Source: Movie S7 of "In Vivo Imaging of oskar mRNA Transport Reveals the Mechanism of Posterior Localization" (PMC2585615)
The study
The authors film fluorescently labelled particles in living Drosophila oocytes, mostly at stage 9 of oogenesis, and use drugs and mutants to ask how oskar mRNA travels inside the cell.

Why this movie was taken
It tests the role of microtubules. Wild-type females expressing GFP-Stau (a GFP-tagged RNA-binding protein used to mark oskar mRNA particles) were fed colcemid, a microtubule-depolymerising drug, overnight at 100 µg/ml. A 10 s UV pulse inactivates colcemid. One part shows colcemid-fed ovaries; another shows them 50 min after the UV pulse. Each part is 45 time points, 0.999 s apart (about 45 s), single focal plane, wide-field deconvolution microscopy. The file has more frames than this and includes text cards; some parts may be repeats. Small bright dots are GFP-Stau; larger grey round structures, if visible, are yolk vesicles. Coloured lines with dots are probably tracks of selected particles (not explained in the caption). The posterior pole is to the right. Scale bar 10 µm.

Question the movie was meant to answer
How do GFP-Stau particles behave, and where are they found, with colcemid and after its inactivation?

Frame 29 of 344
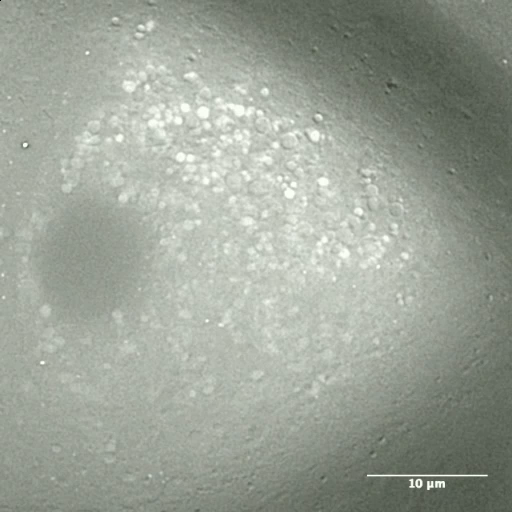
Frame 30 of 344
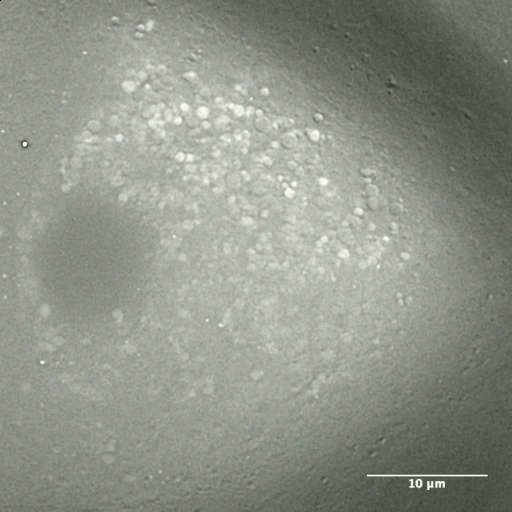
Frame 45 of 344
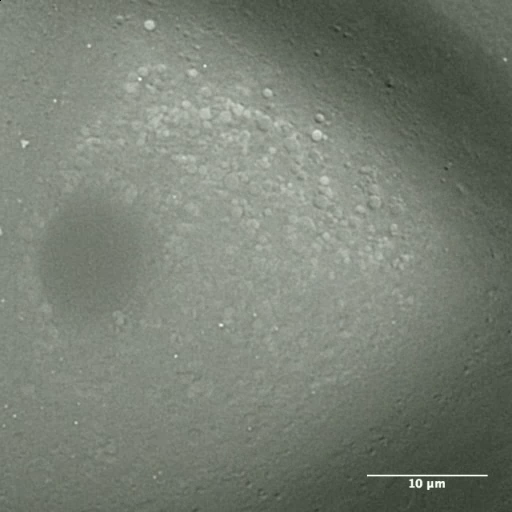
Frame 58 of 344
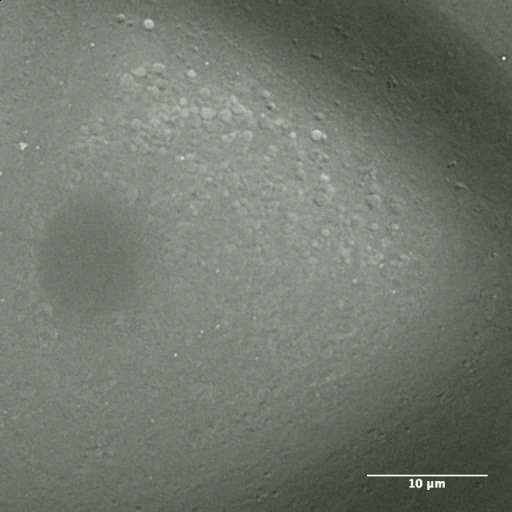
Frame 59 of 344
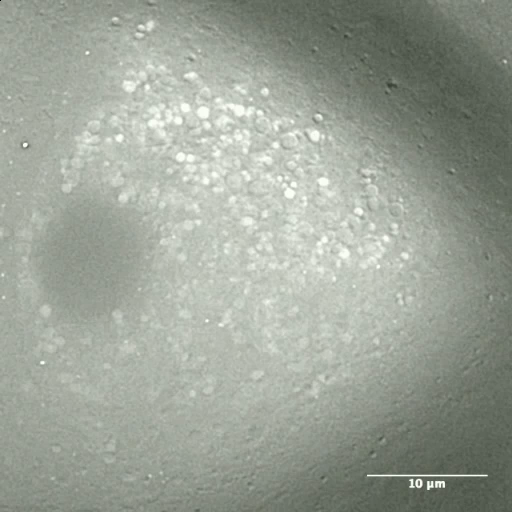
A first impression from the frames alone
A twofold size mismatch may undercut the comparison of jiggling with and without colcemid. Seen: the two oocyte nuclei fill a similar share of the view. The printed bars are also nearly the same length but read 10 µm for the treated cell and 20 µm for the recovered one, so the nuclei come out at about 9-10 µm and 18 µm. The enlarged recovered region agrees with its 20 µm bar. Inference: either the treated oocyte is much younger or smaller, or its magnification or bar is wrong. If the bar is wrong, every treated displacement doubles. Confinement of about 0.2 µm over 12 s becomes about 0.4 µm, close to the roughly 0.5 µm seen in the recovered oocyte. The absence of long runs would survive, but the apparent loss of small-scale agitation would mostly vanish. If the cell is younger, oskar may not yet be due at the posterior.

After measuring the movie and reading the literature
One scale bar contradicts the paper's own figure
The recovered oocyte looks almost twice as large as the drug-treated one because its 20 µm bar disagrees 1.6-fold with the paper's own figure of the same cell; if the figure is right, which is likely but not proven, the two nuclei are about 10.5 and 11.4 µm wide and most of the apparent difference in particle jiggling goes away.

The limits come first. The raw files, lens and egg-chamber stages are not available, and the movie has one treated and one recovered oocyte. So a contradiction can be shown, but not with certainty which scale is wrong.

The observation is real. The bars are 120 px for 10 µm and 115 px for 20 µm, and the nuclei about 126 and 104 px wide. By the printed bars they are 10.4 and 18.1 µm, a ratio of 1.74.

The reader suspected the treated bar. Supplementary Figure S2 points to the other one. It shows the same two oocytes in equal panels under one 10 µm bar. Matching landmarks, the treated movie bar agrees with the figure within 1%, while the recovered bar disagrees 1.59-fold. The close-up shares the recovered calibration, so its agreement proves nothing.

I think the recovered movie bar is wrong, at about 80%. The caption gives one magnification for all of Movie S7, and the pixel size in the Methods fits the figure panels if the camera view is 1024 pixels, which is my assumption. Particle width is only weak support. Treated dots from yolk-free cytoplasm predict the recovered width well under the figure scale (2.16 against 2.25 px, 30 and 106 dots), but dots in Movies S1 and S6 predict 2.7-3.0 or 1.74 px under the two scales and decide nothing, and two oskMS2 movies lie nearer the printed bar. Track speeds do not decide either (53 steps). The main rival, at 16%, is that the recovered cell was really imaged at lower power and the figure panel lacks its own bar.

If the figure is right, the nuclei are 10.5 and 11.4 µm, and a much younger treated cell is not needed. The reader's consequence for jiggling then holds in part: the recovered values shrink, rather than the treated ones doubling. At 10 s, recovered particles move 0.42 µm by the bar and 0.26 µm corrected (26 tracks); treated ones 0.16 µm in yolk-free cytoplasm (7 tracks) or 0.20 µm with all dots (46 tracks). The ratio of diffusion coefficients falls from 6.8 to 2.7. Whether the rest is biology is untested. Vesicle diffusion is known to halve without microtubules, but here there is one cell per condition and the difference nearly disappears when all treated dots are counted.

None of 4 other movies showed a demonstrable bar error, though only one was checked against a figure. The paper's claims, that runs stop and resume and posterior signal returns, do not depend on the bar. The treated part also has 30 frames shown twice, not 45. This is a probable labelling error, of use to anyone re-measuring the movie, not new biology.

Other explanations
(a) Both movie bars right; the recovered cell was imaged at lower power and S2C was placed beside S2A without its own bar: about 16%. For: S2C has no bar, 1.59 is also near a real 100x/63x lens change, some dot sizes fit. Against: one caption magnification and the Methods pixel. The figure would then mislead. (b) Treated bar wrong (the reader's version): about 3%; it matches S2A within 1%. (c) Treated oocyte younger: untestable here; under the figure scale it need explain only 10.5 versus 11.4 µm, under rival (a) the full 1.74. (d) Section depth alone: about 1%; it could cover the last 9%, hardly 74%. Coloured tracks do not decide: 6 tracks, 53 moving steps, mean 0.52 µm/s by bar, 0.32 corrected, wild type 0.45; the by-bar value is in fact slightly nearer.

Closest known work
PMC2585615 (opened, source): Fig S2 shows the same oocytes with a scale that conflicts with the movie; it does not comment. PMC5688094 (opened) is the nearest biology: colchicine feeding abolishes persistent motion and lowers vesicle diffusion from about 0.003 to 0.0014 µm2/s and makes vesicle distribution uneven; same direction as here, but vesicles and actin, not GFP-Stau. PMC5414183 (opened): colcemid and UV inactivation, no nucleus size found. PMC10814754 (opened): nucleus position review, no size found. Searches found no correction notice and no reference nucleus size. Left as new: only the labelling contradiction, and an untested residual jiggling difference.

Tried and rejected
Dot width as a decisive ruler: a check seemed clear (0.23 treated, 0.37-0.38 recovered, 0.29 in S1 and S6), but S3 and S8 measure 0.35-0.48 µm, and the resampling test left S1 and S6 midway between the two scales; now only weak support. Coloured-track speed as a ruler: first extraction double-counted dots; repeat undecided. S6 against S2D looked discordant until S2D was recognised as a crop of about 0.64. Published oocyte nucleus size as a ruler: none found. Probability of the bar error lowered from 90% to 80% after a check.

